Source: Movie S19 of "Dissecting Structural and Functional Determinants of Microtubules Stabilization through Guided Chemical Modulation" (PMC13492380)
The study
The authors compare paclitaxel and related taxane derivatives, asking how each affects microtubule structure and how motor proteins and the neuronal protein Tau behave on the resulting microtubules.

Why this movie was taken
It is one of a set testing Tau binding to microtubules stabilized in different ways. This is a cell-free assay in a flow chamber. Microtubules of porcine brain tubulin (2% biotin-labelled, no fluorescent label) were assembled in the presence of paclitaxel ("PTXpre") and fixed to the glass by antibodies. Purified human Tau441 tagged with mCherry is filmed by TIRF microscopy; the orange signal is taken to be Tau-mCherry (the colour is not labelled). In the protocol, 10 nM Tau is filmed first, then 40 nM is added and the same area filmed again; this file is the 40 nM step. Identification rests on caption and file order; no condition is printed in the frames. Single panel, one image every 7 s for about 4 min; printed clock 00:00:07 to 00:03:58. Scale bar 5 µm.

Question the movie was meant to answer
How is Tau signal distributed along these microtubules, and does it change over time?

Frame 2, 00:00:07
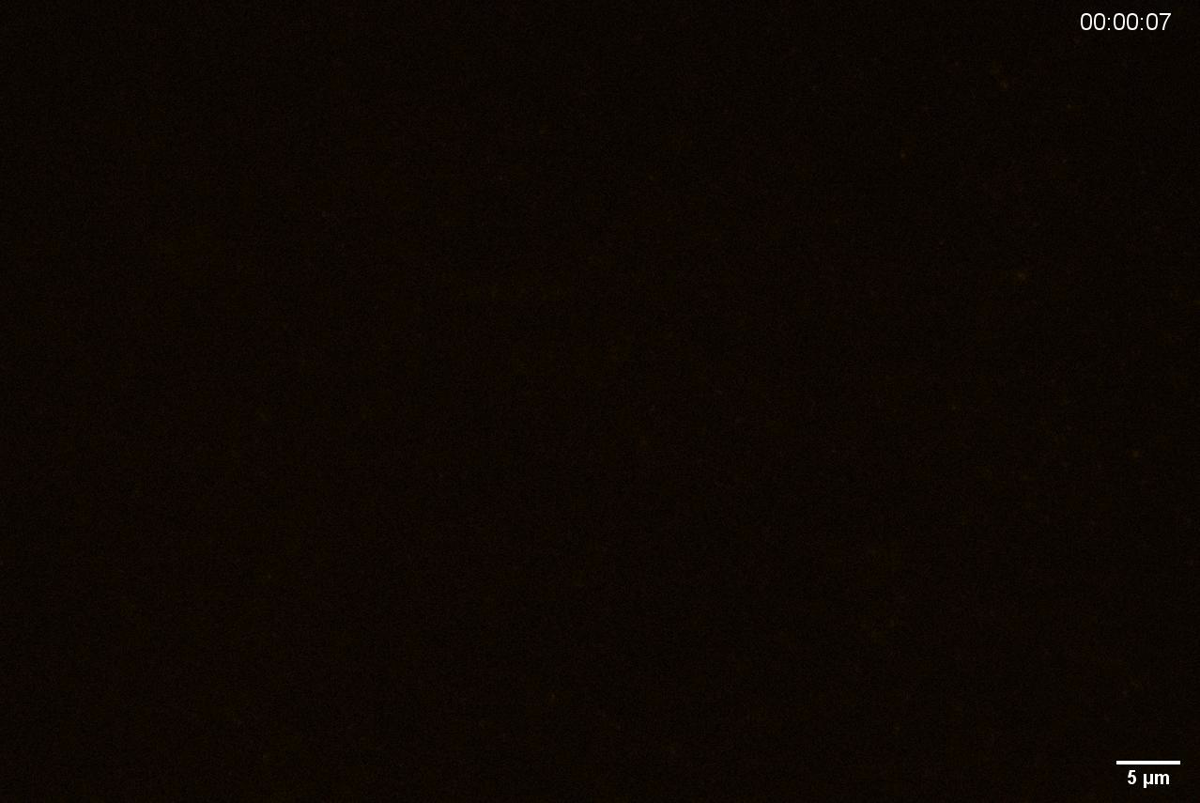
Tau is a largely disordered neuronal protein that helps organise axonal microtubules. Structural work shows its repeat region lying along the outer ridges of protofilaments, while taxanes sit on the luminal side of β-tubulin, so the drug can influence Tau mainly by altering the lattice. In other reconstitutions, Tau either binds diffusely, exchanging rapidly, or assembles cooperatively into dense, sharp-edged patches called envelopes, which compact the spacing between tubulin dimers. Envelopes form readily on compacted GDP lattices and on lattices that paclitaxel expands reversibly, but not on the irreversibly expanded GMPCPP lattice (PMC13619133). The experiment asks whether Tau-mCherry coats these microtubules evenly, gathers into patches, or hardly binds, and whether that changes over minutes.

The dose and drug are less certain than the caption suggests. A companion film of these same microtubules opens with Tau already on them, so this is most likely the first, 10 nM step, not the 40 nM step. The set's file order does not match its contents, and the order that fits makes these microtubules stabilised with compound 1b, not paclitaxel.

At this first time point, very little Tau is detectably concentrated on microtubules: there are scattered spots and faint patches, with no convincing filament. The solution glow is also almost absent, so Tau has probably only begun to arrive. Because the tubulin carries no fluorophore, the microtubules themselves cannot be located.

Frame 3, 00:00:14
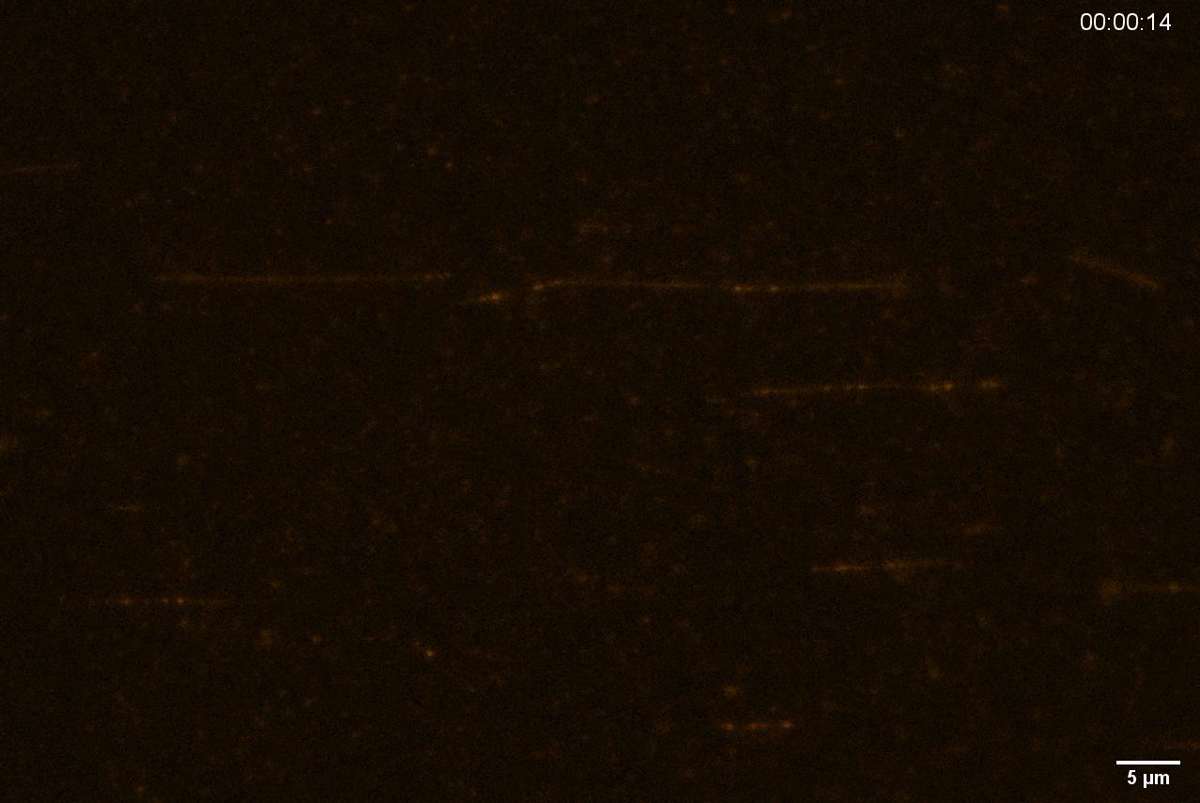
Tau has now bound to the microtubules, going from no convincing filament to visible decoration within one 7 s interval. Tau-mCherry outlines several straight, mostly parallel filaments, probably microtubules aligned by flow before they were attached. The even glow between filaments rises at the same time, as expected if Tau is arriving in the chamber, so late arrival explains the empty first frame better than intrinsically weak binding. Loading within seconds would fit positively charged Tau being drawn to tubulin's acidic tails.

The coverage is uneven. The long microtubules carry a thin, fairly continuous layer with a few brighter spots, whereas several shorter ones look beaded, with dim stretches between spots. The filaments are slightly blurred, so small clusters may be under-resolved. The beads may be small Tau clusters, lattice irregularities that bind Tau better, or preformed aggregates that landed there. They are short and lack the extended, sharp-edged plateaus expected of envelopes, so cooperative assembly is not yet evident. Spots off the filaments are probably Tau stuck to the glass.

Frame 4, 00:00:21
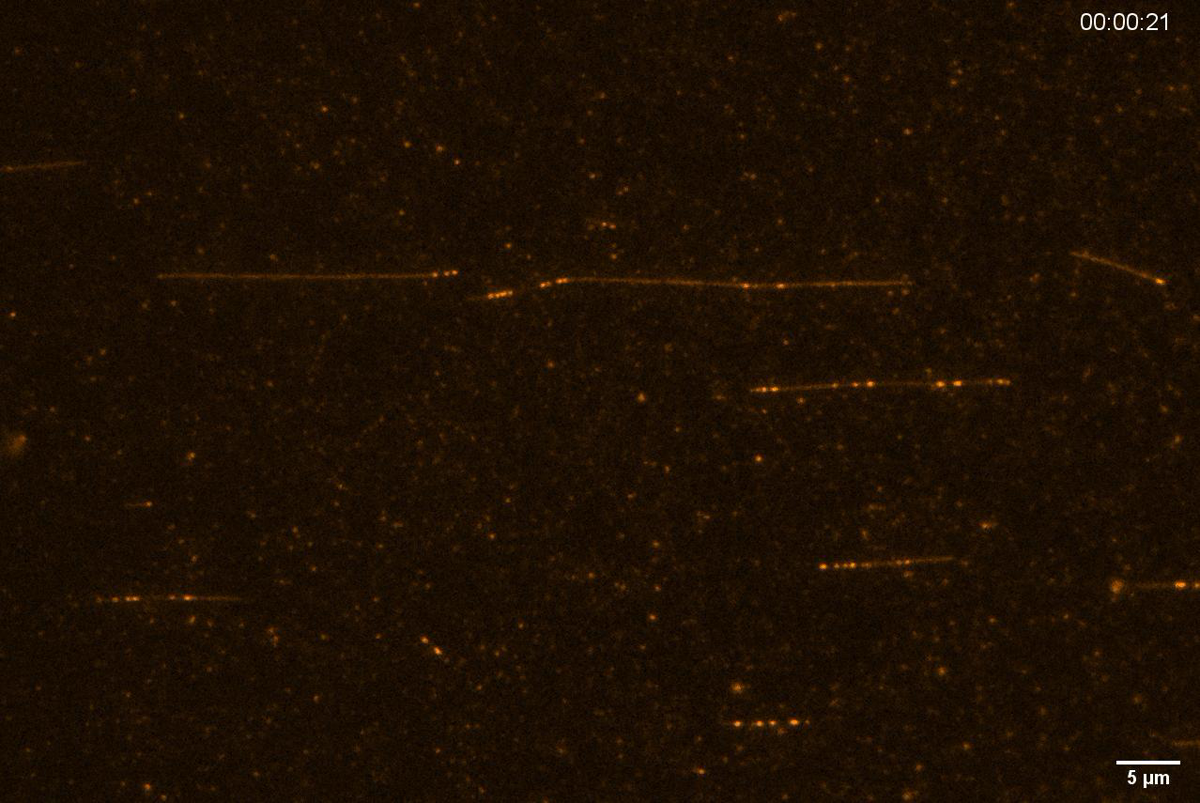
Tau now shows two kinds of binding on these microtubules: a thin, continuous layer and compact bright clusters. The long microtubules carry mostly the layer, with few clusters. Several others hold rows of clusters joined by dimmer but still Tau-positive stretches, so Tau binds between the clusters too. Many clusters match positions already faintly bright 7 s ago, which suggests preferred or longer-lived sites, perhaps lattice defects, seams between joined segments or small Tau assemblies. Some sit at microtubule tips, but many tips lack one, so ends are not a general rule. None has widened into an envelope-like plateau.

Tau is still loading. The thin layer's total signal on the long microtubules has about doubled in 7 s, and the glow between filaments has risen again. Filaments and glass spots also sharpened, so better focus helps the clusters stand out, but refocusing only redistributes light and cannot account for the added layer and glow. This supports Tau arriving and binding over these first seconds.

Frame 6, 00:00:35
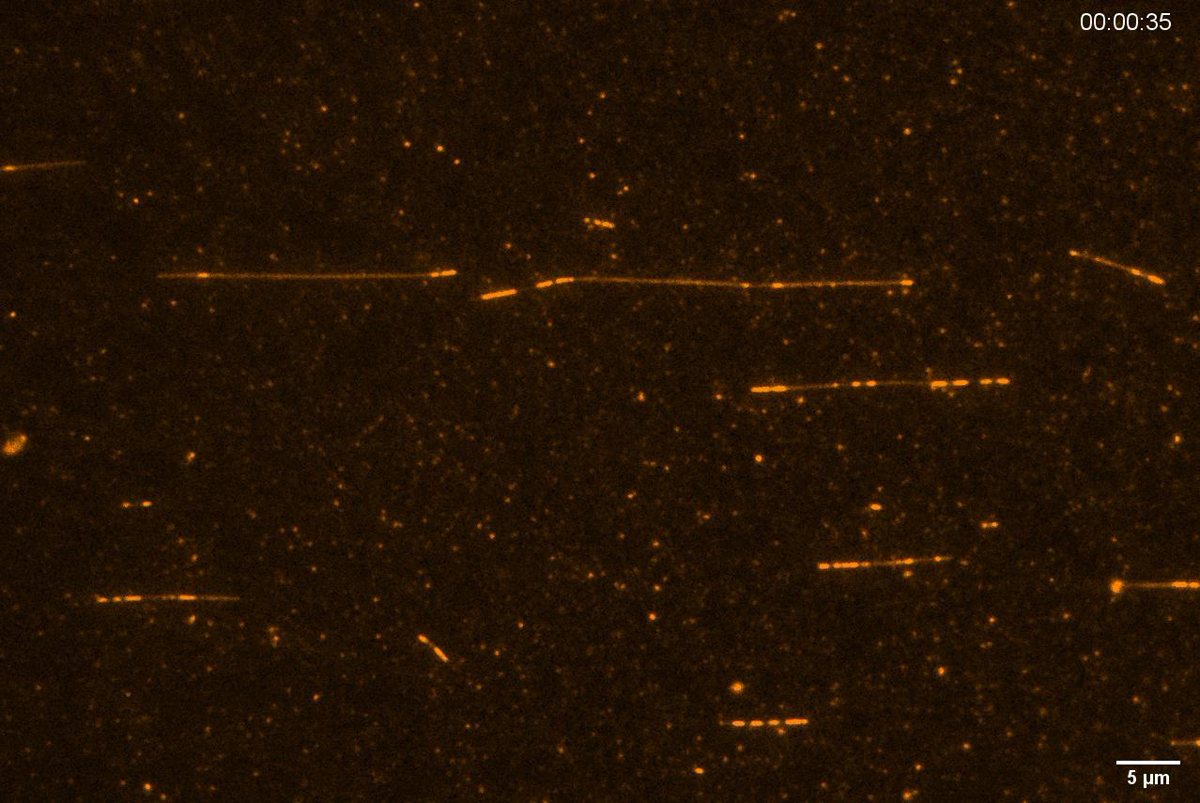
Tau is now assembling cooperatively: the compact clusters lengthen along their microtubules into dense, sharp-edged patches resembling Tau envelopes. Clusters that were round at 21 s have become short dashes, many gaining very roughly half a micrometre in 14 s. Some neighbours are merging, while the layer between patches stays much thinner, although it too is still gaining Tau. Spots on the glass brighten slightly but do not elongate, so refocusing cannot explain this growth.

Bound Tau probably favours binding of more Tau at each patch edge, perhaps by compacting the adjacent lattice, as in other reconstitutions. If so, the stabilising drug on these microtubules has not blocked the switch, although lattice spacing is not measured here. New patches also nucleate, one inside a sparsely covered long microtubule and others at tips, so starting sites seem limiting on long microtubules.

The earlier clusters, which I treated as possible lattice defects or landed aggregates, now look mostly like nuclei for patch growth, though defects could still seed them.

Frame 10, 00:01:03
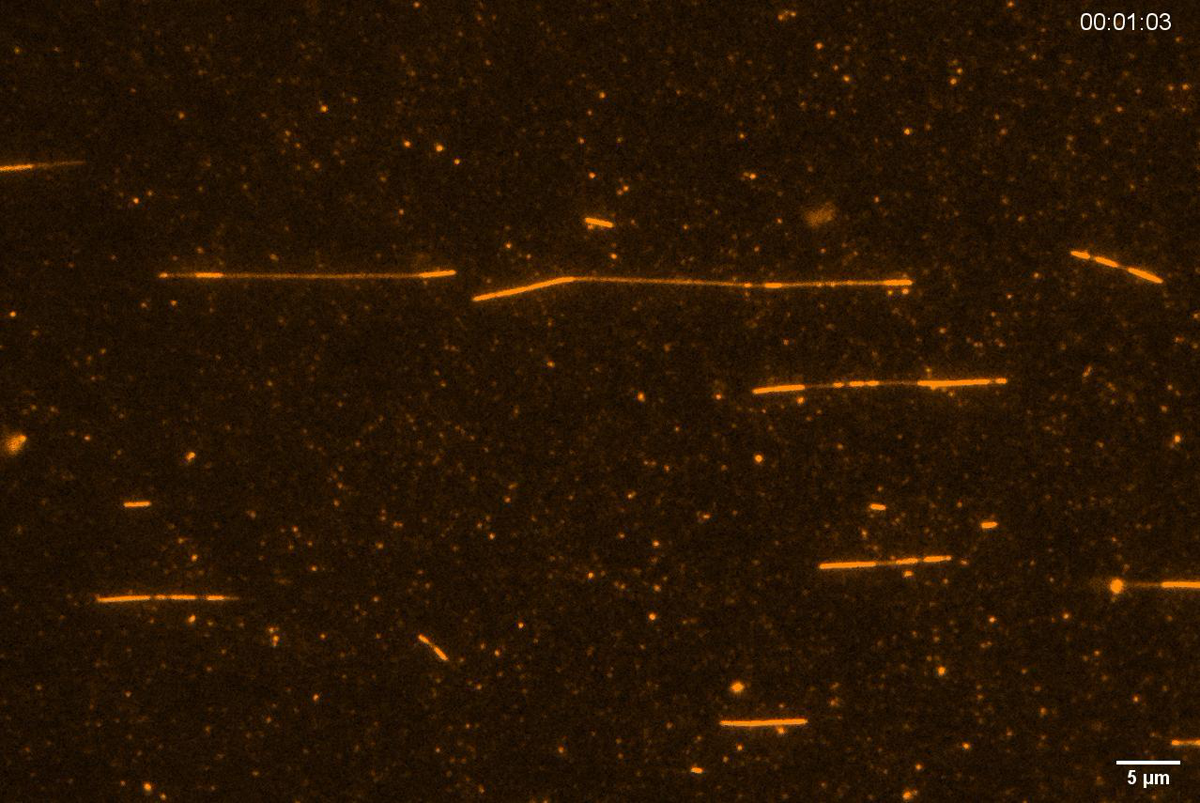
Tau patches are now spreading along their microtubules and fusing into long, dense plateaus. On the short microtubule that carried a row of dashes, the gaps close over roughly 20 s and Tau covers it end to end. At one end of a long microtubule, two patches join into a single stretch of about 8 µm, closing a gap of nearly 2 µm. Edges there advance at very roughly 40 nm/s, or about five tubulin dimers per second, as expected if bound Tau favours neighbouring binding.

Lengthening without obvious loss of established patches supports envelope-like assembly. Long microtubules with few nuclei remain largely covered by the thin layer, consistent with limited starting sites. Growth is also uneven: the fused patch hardly advances beyond a bend, and some narrow gaps persist. Local lattice differences, such as defects or changes in protofilament number, could be slowing the edges, so nucleation is probably not the only limit.

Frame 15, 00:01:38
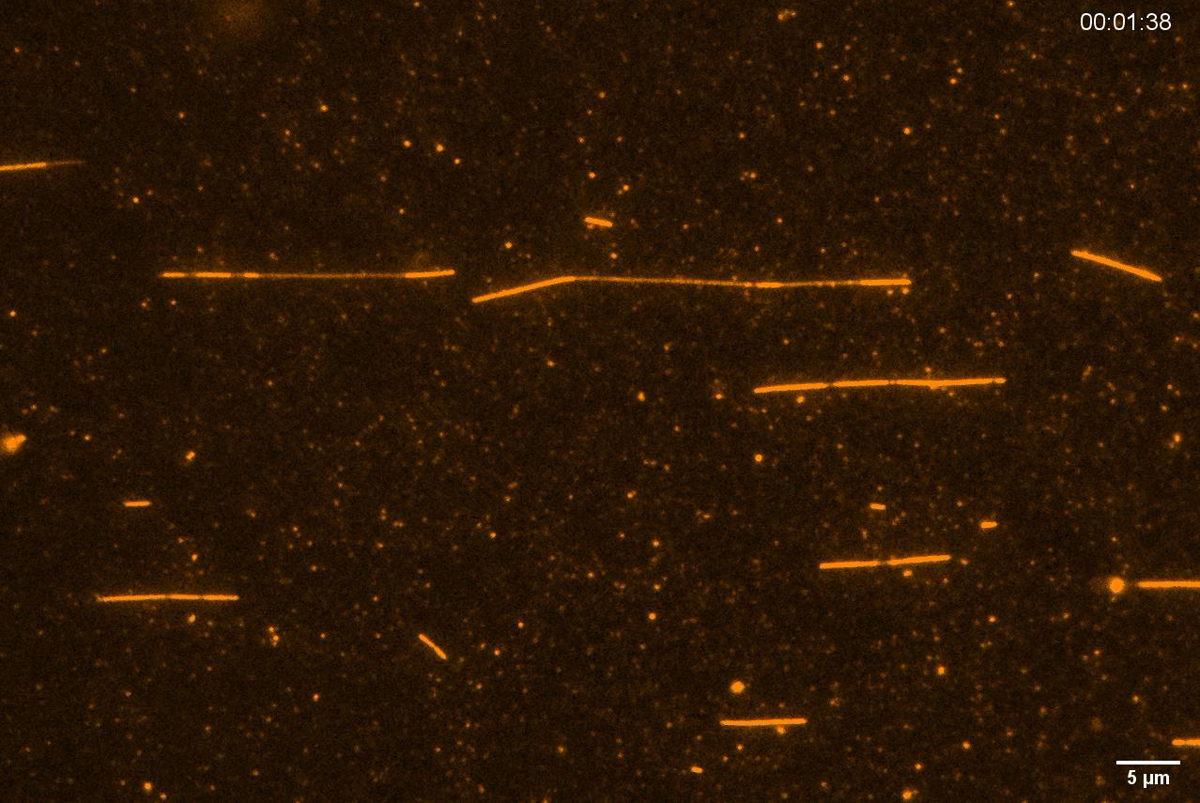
Tau is still assembling by advancing from existing patch edges, and the microtubules with many nuclei are now almost covered. On the medium-length one, patches about 3 µm apart meet within 35 s, which is very roughly 40 nm/s per edge, similar to before. End patches on the long microtubules also extend inward at comparable rates, so free Tau does not yet appear limiting.

The remaining thin layer has not filled in uniformly, as expected if a dense state spreads by contact. A new patch does appear inside one long microtubule, next to an older one, so nucleation continues but remains sparse.

Some narrow gaps resist closure. One on a shorter microtubule has lasted about 20 s, although freely advancing edges should cross it within several seconds. The edge at the bend also remains nearly stationary. This strengthens the idea of local barriers, probably lattice defects or curvature, or a mismatch where two patches meet; antibody attachments are another possibility.

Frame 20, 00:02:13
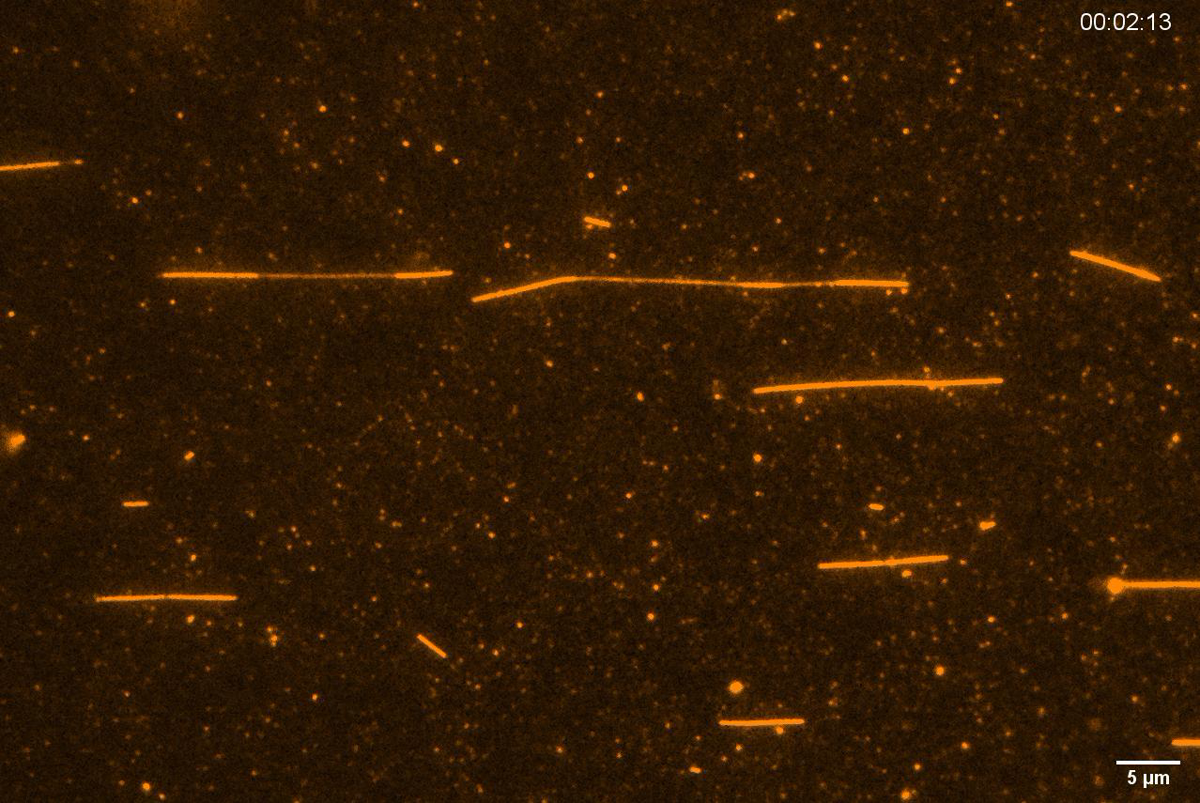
Tau is still assembling edge by edge, and stalled gaps are now closing. The narrow gap on the shorter microtubule fills by about 2:06, and another on its longer neighbour by about 1:52. This corrects my barrier reading for these two: they were temporary pauses, perhaps slow matching of two patches or a defect that Tau eventually bridged.

On the left long microtubule, three patches near one end fuse into a single plateau of roughly 7.5 µm, yet its inner edge barely advances. The opposite patch creeps inward at very roughly 20 nm/s, while the end patch on the bent microtubule gains about 1.8 µm, near 50 nm/s. That patch swallows two compact clusters that had sat ahead of it for over a minute without lengthening, so not every bright cluster is a working nucleus. The edge at the bend stays put. Edges sharing the same solution thus behave very differently, so loss of free Tau alone cannot explain the stalls; local lattice structure or edge polarity probably contributes.

The thin layer still spans the long microtubules' interiors without becoming dense. With few nuclei there, coverage depends on these uneven edges.

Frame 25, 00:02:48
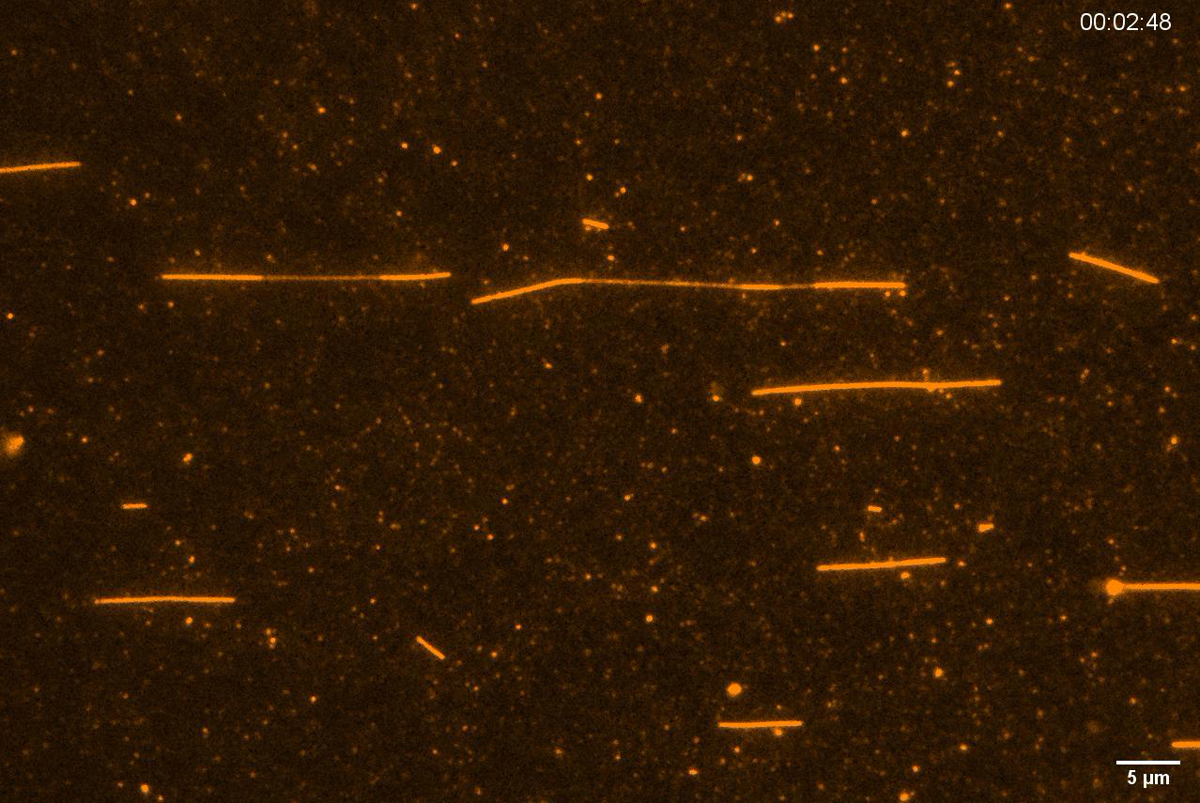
Tau is still converting the thin layer into dense patches by edge growth, but mainly from one side of each remaining gap. On the left long microtubule, the right-end patch advances inward by about 1 µm (roughly 30 nm/s) while the facing edge gains less than half that. On the bent microtubule, the end patch gains about 1.6 µm (roughly 45 nm/s) toward a neighbouring patch whose facing edge barely moves. The bend edge, stalled until now, begins to advance, gaining about 0.7 µm (roughly 20 nm/s), so the bend is not a permanent barrier.

The slower edges on both microtubules face the same direction, which makes an effect of polarity more plausible. However, the plus ends are unmarked and flow need not align polarity, so local lattice differences remain possible. The fast end patch has slowed only slightly, while the left long microtubule's end patch and the bend edge have sped up, so a general shortage of Tau is unlikely.

At a microtubule tip on the far left, a small Tau patch joins its neighbour by about 2:41. Fully covered microtubules stay covered, though their signal is clipped in the display, so further Tau loading there would not be seen. The long interiors have not become dense independently of the edges.

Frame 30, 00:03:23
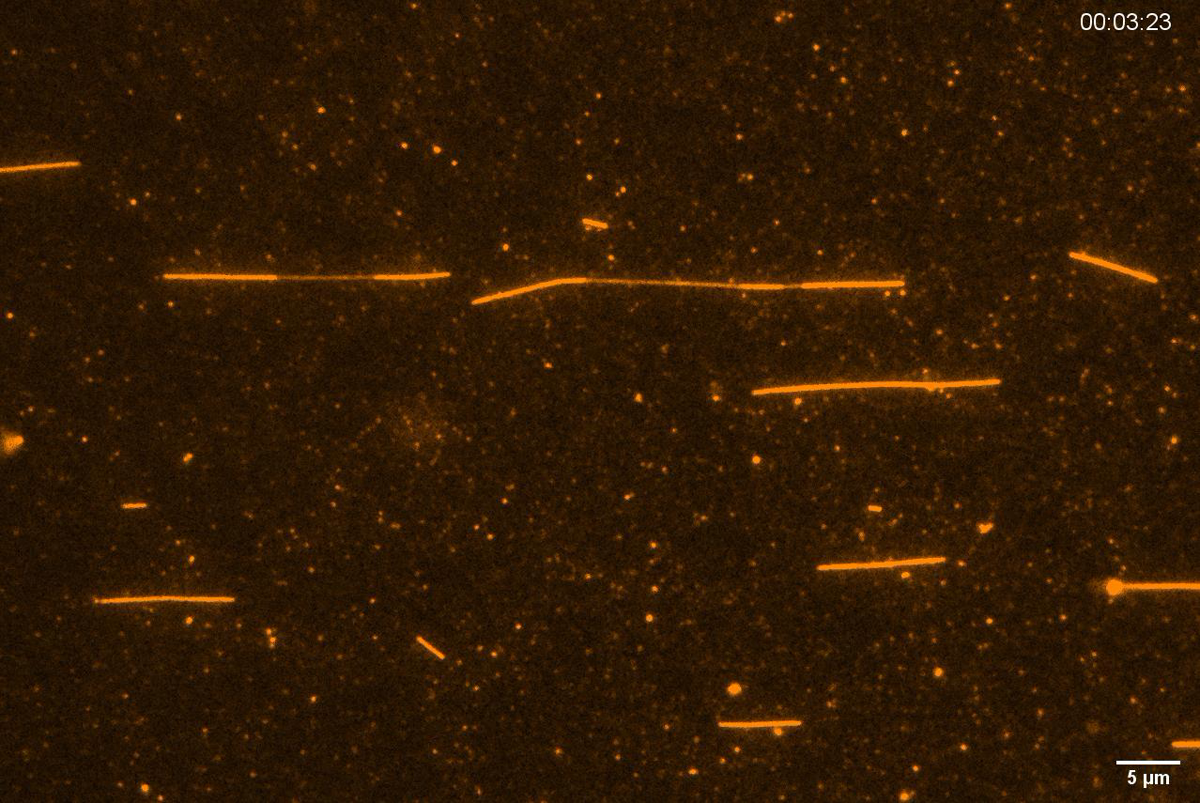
Tau is still extending dense patches from their edges, but which edge grows fastest has changed on the left long microtubule. There, the left patch, previously slow, advances inward by a little over 1 µm (roughly 30 nm/s), while the right-end patch, which had led, slows to less than half that rate. This weakens my polarity explanation: a fixed difference between plus- and minus-facing edges would not reverse on the same microtubule. Edges more likely pause and resume as they meet local lattice differences, which are not visible here.

On the bent microtubule, the end patch slows from about 45 to 27 nm/s as its gap narrows to roughly 1.7 µm. The patch opposite barely moves, and the bend edge gains only about 0.3 µm.

Some edges slow while another speeds up in the same solution, so free Tau still does not seem exhausted. The thin layer also holds a roughly steady level, as expected if supply and loss balance. No new patch is evident within the remaining thin layer, so the unfilled interiors still depend on existing edges.

